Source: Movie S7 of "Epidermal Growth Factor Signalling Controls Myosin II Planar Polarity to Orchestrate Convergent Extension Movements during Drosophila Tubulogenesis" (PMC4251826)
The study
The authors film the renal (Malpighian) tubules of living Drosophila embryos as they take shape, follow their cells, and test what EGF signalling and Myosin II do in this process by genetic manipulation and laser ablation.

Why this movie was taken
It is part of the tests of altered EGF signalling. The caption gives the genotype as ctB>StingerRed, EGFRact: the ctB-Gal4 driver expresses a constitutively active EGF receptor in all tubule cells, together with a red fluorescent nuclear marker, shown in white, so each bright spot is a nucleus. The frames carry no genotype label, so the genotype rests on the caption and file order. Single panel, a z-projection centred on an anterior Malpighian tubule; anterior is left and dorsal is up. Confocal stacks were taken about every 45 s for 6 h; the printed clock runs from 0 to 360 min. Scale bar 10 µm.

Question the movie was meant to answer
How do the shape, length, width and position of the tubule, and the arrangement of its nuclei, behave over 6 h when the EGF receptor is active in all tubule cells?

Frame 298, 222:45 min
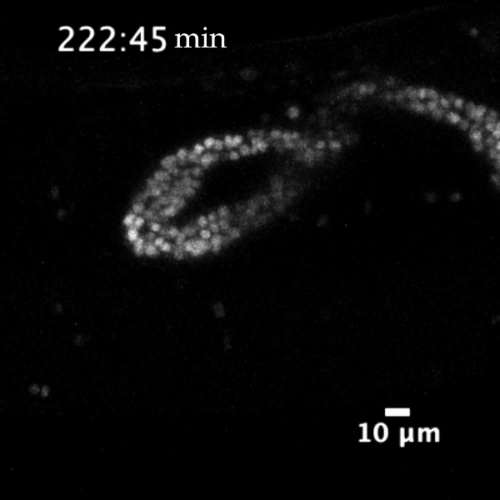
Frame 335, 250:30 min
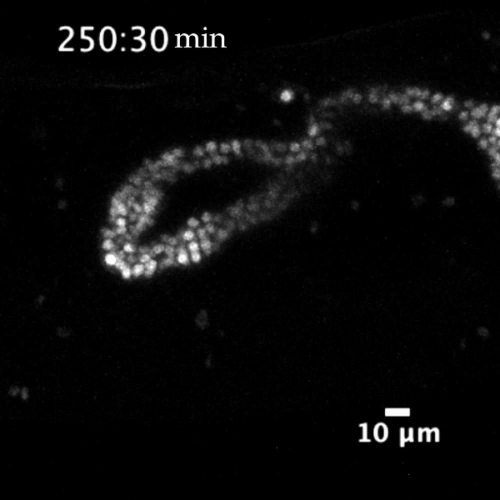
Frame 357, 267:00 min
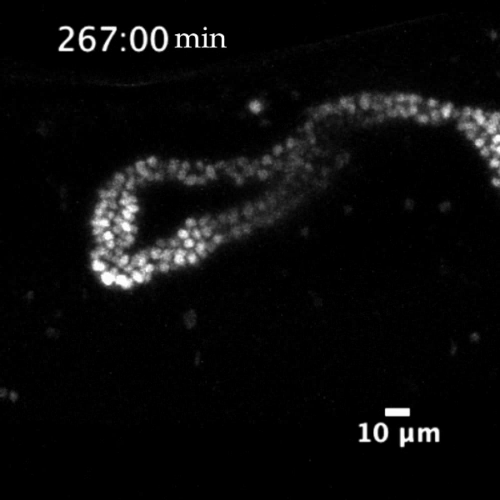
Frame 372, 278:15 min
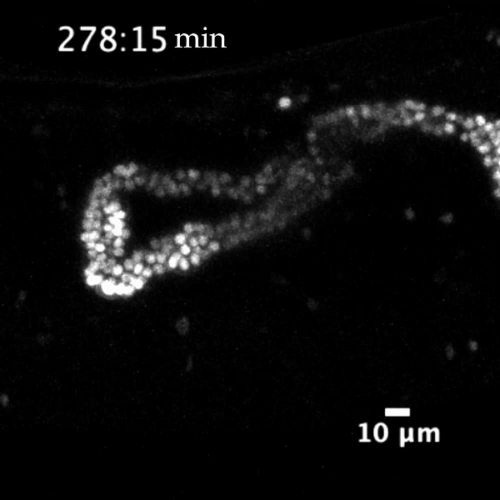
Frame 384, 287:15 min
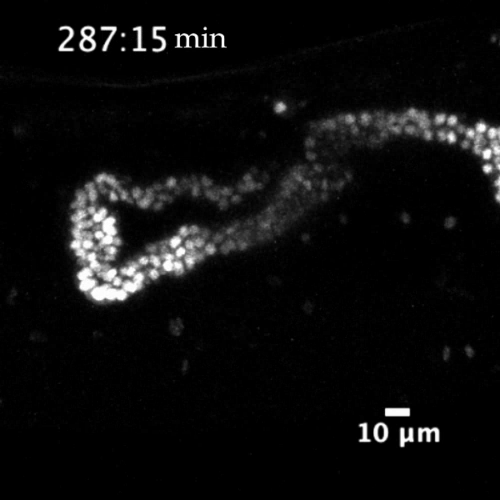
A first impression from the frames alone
The distal end holds beside a second tube, then slips free and the limb slides forward and buckles. Seen: from about 216 to 256 min the distal end rises in a narrow file to the anterior face of the posterior tube. By 278-288 min it is separate and has slid forward, and the limb becomes wavy. The posterior tube's face hardly moves during the release. Established: normal tip cells grip alary muscles, release and recoil. Inference: this is a grip-and-release event, but the visible contact is with another tube, so the hold could be an abnormal tubule-to-tubule adhesion and not a muscle attachment. The projection cannot separate contact from overlap.

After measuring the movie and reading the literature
Stubby kidney tubule's tip stalls, then slides forward
In one fly embryo whose kidney tubule has EGF signalling switched on everywhere, the tubule's far end lags for about half an hour and then slides about 25 micrometres forward, much as normal tubule tips do when they let go of one small muscle and move to the next; what held it was not visible, and nothing shows that it was stuck to the neighbouring tubule.

The anterior renal tubule of the fly grows as a loop: its kink leads forward and its distal end lags as a tether. The first reader saw the far end of an EGFR-activated tubule wait beside a second tubule, slip free and slide, and asked whether it had been stuck to that tubule.

What cannot be tested comes first. The film has no z-slices and no label for tip cell or muscle, and there is one EGFRact embryo. What held the end is therefore inferred.

The event itself is real, once in one tubule. After swinging dorsally, the end stalls from about 232 to 261 min. It first drifts with its neighbours, then creeps. At 261 min its separation speed from the posterior tubule rises from 0.25 to 1.0 µm/min. In 27 min it goes 25 µm forward and 21 µm ventrally, about half of the ventral part shared with sinking neighbours. Fitted separately, the kink speeds up at the same moment and slows when the slide ends. The limb shortens by about 15 µm and looks wavy. A restraint giving way would look like this. A second pause is possible, but the tip is dim by then.

Was the restraint the neighbouring tubule? Little points there. In the control movie the tip also lies within 4-9 µm of the posterior tubule in projection, dwells, and advances 22.6 µm. In the dominant-negative movie it also withdraws from beside that tubule, by eye only; my tracker failed there. When the end lets go, the posterior tubule does not spring back: its small change in forward speed is shared by the limb junction and a free nucleus. Much of the apparent bridge of nuclei stays with the posterior tubule.

The published normal behaviour fits better. Wild-type tip cells hold successive alary muscles for about 30 min, then detach, recoil forward and rebind over about 25 min (PMC3898071). The 29 and 27 min here are similar, though the first depends on where I started the hold. Some results count against too close a match: the control tip breaks away about 30 min earlier and moves at half the speed, and its kink does not speed up. Drag without a discrete grip remains possible.

The source paper mentions tip-cell tethering but, in the text and figures I opened, does not describe this event; its reconstruction stops at 241:30, before release. This is a known kind of behaviour in a genotype where I found no report of it. Filming several EGFRact embryos with labelled alary muscles and tip cells would settle it.

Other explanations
(a) Abnormal adhesion to the posterior tubule, 0.10. For: projected nearest-nucleus gap about 5-7 µm in the hold. Against: control gaps are 4-9 µm over frames 318-366; the posterior tubule shows no recoil of its own at release (its slowing in x is shared by junction and free nucleus); sharp tip nuclei cross over the blurred junction as they slide; much of the apparent file on the posterior face stays with that tube. Tip nuclei are about 3 times brighter than the face nuclei beside them (127 against 40), which is weak evidence for different depth. (b) No discrete grip; drag, elongation and a faster-pulling kink explain stall and slide, 0.17. For: the tip moves with its neighbours in 310-328 and creeps from 328; the slide is steady; control kink does not accelerate. Against: sharp break, shared in time by tip and kink but not by neighbours. (c) Ventral sinking of the gut or embryo roll, 0.02: neighbours sink but do not go forward. (d) A bright wandering cell dislodges the tip, 0.01: it leaves by frame 330, about 20 frames before release.

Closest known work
PMC3898071 (opened) is nearest: wild-type anterior tip cells bind A5/A6, then A4/A5, then A3/A4 alary muscles, hold about 30 min, deform the muscle, recoil forward and rebind over about 25 min; detachment attributed to forward traction. Same: stall, forward slide, similar durations. Differs: muscles labelled; wild type and numb, cv-c, integrin and other manipulations; I found no constitutively active EGFR in the passages read. Left as new: one such stall-and-slide in an EGFRact tubule, with the kink speeding up as the end lets go. PMC10822924 (opened): review restating sequential adhesion. PMC4251826 (source, opened): tethering mentioned only. PMC2941037 (abstract only): BMP guidance. Searches for contact between tubules and for EGFR activation and tip anchorage returned no matching report.

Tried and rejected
A patch on the posterior tube's face seemed to move with the tip, but its window held the tip nuclei; replaced by a patch away from the tip and a face column tracked only after separation. A centreline ripple measure was discarded: it fell as the visible waviness rose, because it mixed loop and limb; waviness is therefore by eye. x-kymographs were too crowded. The control tip link drifts after about frame 440 and was used only to 406. The EGFR-DN tip track failed: the overlay shows it off the tip in most frames, so its fit is not used. An earlier control dwell (222-254) and advance is weaker (SSE ratio 0.52 against 0.21).

